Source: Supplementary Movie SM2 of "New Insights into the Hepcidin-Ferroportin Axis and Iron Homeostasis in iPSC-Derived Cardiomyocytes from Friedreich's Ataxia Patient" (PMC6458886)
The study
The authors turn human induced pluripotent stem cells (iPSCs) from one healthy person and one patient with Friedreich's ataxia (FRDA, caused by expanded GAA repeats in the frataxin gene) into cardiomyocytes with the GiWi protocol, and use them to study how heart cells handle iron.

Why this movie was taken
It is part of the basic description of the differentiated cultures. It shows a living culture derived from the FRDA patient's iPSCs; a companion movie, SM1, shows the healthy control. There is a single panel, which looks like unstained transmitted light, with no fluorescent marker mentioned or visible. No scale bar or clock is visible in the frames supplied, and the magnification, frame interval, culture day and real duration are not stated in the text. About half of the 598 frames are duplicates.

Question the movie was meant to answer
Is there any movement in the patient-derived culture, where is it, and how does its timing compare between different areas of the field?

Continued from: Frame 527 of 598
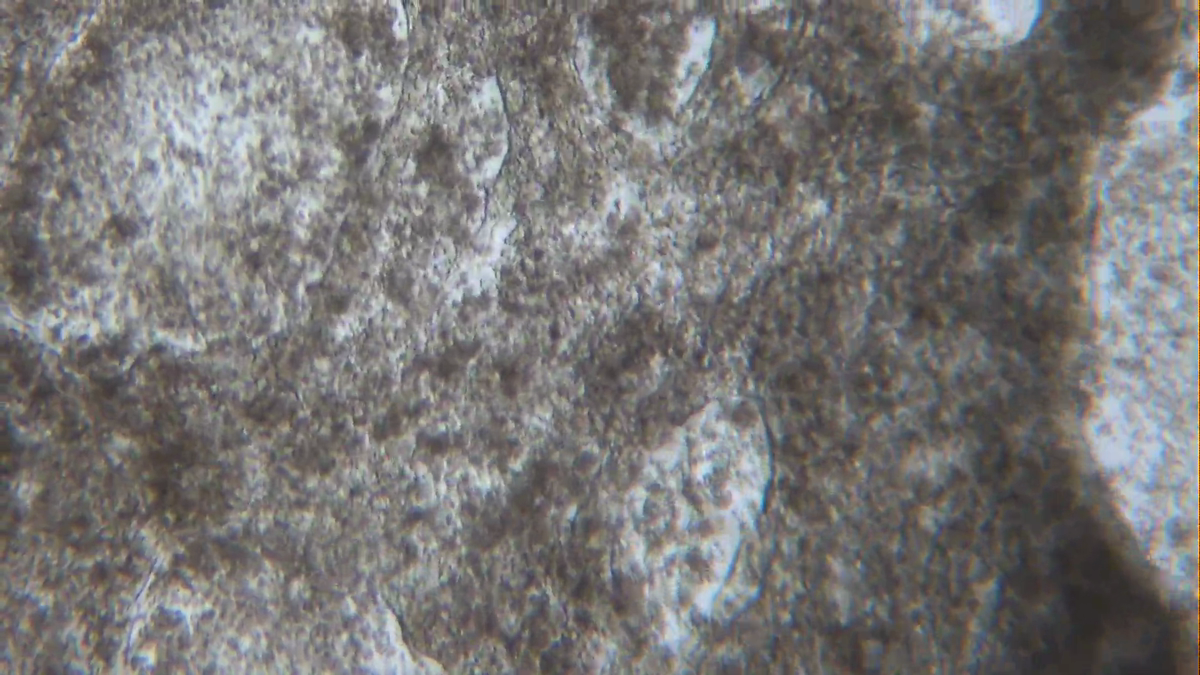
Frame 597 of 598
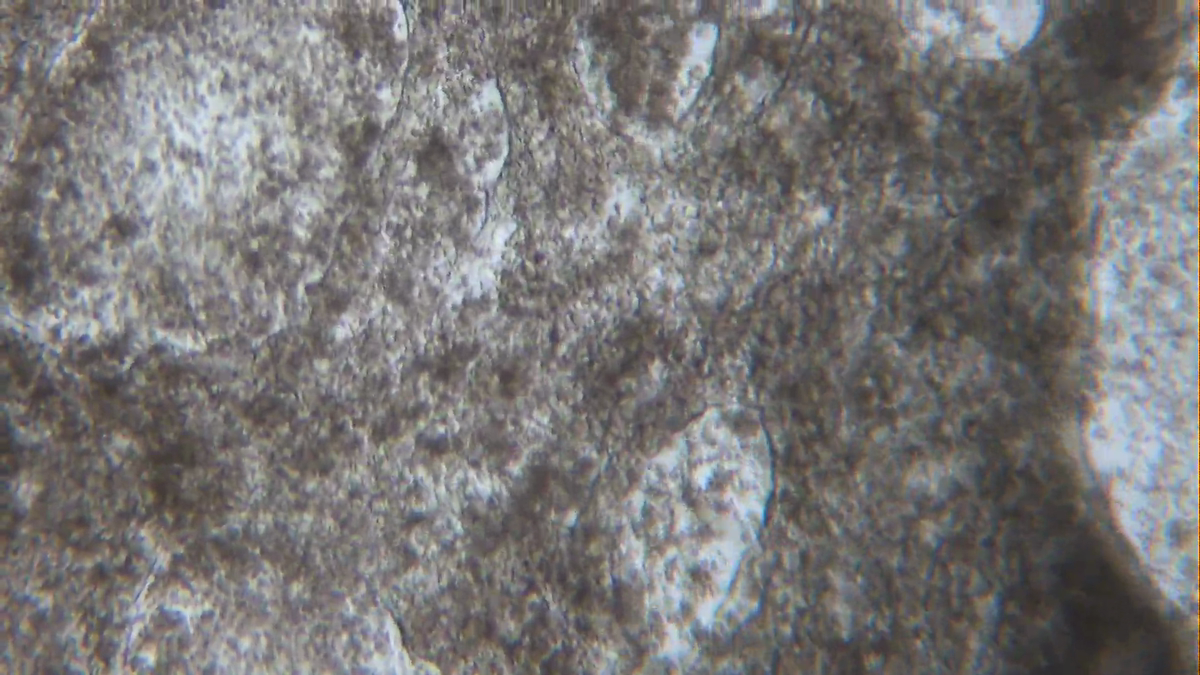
The patient-derived tissue is still beating when the movie ends, so its pacemaking and mechanical coupling held for about 26 cycles. The border, oval patch and gaps are close to their positions 70 frames ago, which fits three beats of just under 23 frames plus a small advance through the sweep. The stroke shows no weakening.

Near the border, the sweep again covers its distance in about 10 frames, against roughly 13 for the slow-starting return. The inward pull eases while the lengthwise return is still under way, as expected if muscle along two axes relaxes at different times, though uneven stiffness remains possible.

The moving regions share one period, but they are not in phase. The dark tissue beside the broad pale area starts inward first, then the tissue beside the oval, then the oval and slit-like gaps, and the border last, a spread of three to four frames or about a sixth of a beat. In single-layer iPSC-cardiomyocyte sheets, spontaneous contraction started at several sites and need not follow the order of electrical excitation (PMC7511828). Calcium or voltage imaging would therefore be needed to locate the pacemaker and separate active from passive tissue.

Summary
The patient-derived culture behaves as a coupled, spontaneously beating cardiac tissue. In such tissue, pacemaking depolarisation triggers calcium release, myosin shortens the myocytes, and gap junctions and adhesions spread excitation and force. Here I see only the resulting movement. The cycle repeats every 22.9 frames, giving about 26 beats by frame 597, with stroke size steady throughout and no missed beat or decline. One early beat near frame 469 is a skipped frame.

Each beat runs from interior to border. The dark tissue beside the broad pale area is drawn inward first, the tissue by the oval next and the border last. Near the border, a lengthwise sweep takes about 10 frames and the opposite, slow-starting return about 13. The near-border tissue loses about 8% of its area during the return and regains it in the sweep, so the return is probably contraction and the sweep relaxation or recoil, though pulls from outside the field could mislead. Steady beating does not show that frataxin deficiency is harmless.

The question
The movie answers most of this. Movement is unambiguous. It is greatest near the thick border, about a third to a half as far lengthwise at the oval, smaller at the slit-like gaps deepest in the sheet, and almost absent in the broad pale area.

All moving regions share one rhythm, but with a fixed delay. The interior is furthest inward at about frame 11 of the first cycle and the border at about frame 14, and this lag of about three frames recurs in every beat. From the first region to the last, the start of the pull spreads over three to four frames, about a sixth of a cycle. The lengthwise turns differ less: the oval leads the border by about one frame and the interior by about two. Displacement cannot separate conduction from passive dragging, locate the pacemaker or give a rate without a clock.

In the control movie, SM1, the culture rests almost motionless between beats, about 46 frames apart. The patient tissue near the border never rests. The frame intervals and scales of the two movies are unknown and each shows one field, so this cannot be put down to the disease.

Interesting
First, contraction seems to travel from the interior to the border, and the inward pull ends before the lengthwise one. I am confident of the order, but not its cause: spreading excitation, differently oriented muscle or slow passive tissue. In single-layer iPSC-cardiomyocyte sheets, contraction started at several sites and need not follow electrical order (PMC7511828). Calcium imaging with traction-force microscopy and sarcomere staining could separate these.

Second, the broad pale area stays almost still beside beating tissue, with a sharp limit between them. It may hold non-muscle cells, or cardiomyocytes that are anchored or uncoupled. The stillness is clear, its cause is not. Troponin T, vimentin and connexin 43 staining, with calcium imaging, would distinguish these.

Third, the thin area beyond the border deflects in time with the beat, by only 2–3% of the largest near-border stroke, so a little force probably reaches this layer. Its pattern also changes slowly, but the motionless pale area changes by a similar amount, so focus or illumination drift is more likely than cell rearrangement. Beads in the substrate would test the force, and membrane labelling with z-stacks the rearrangement.

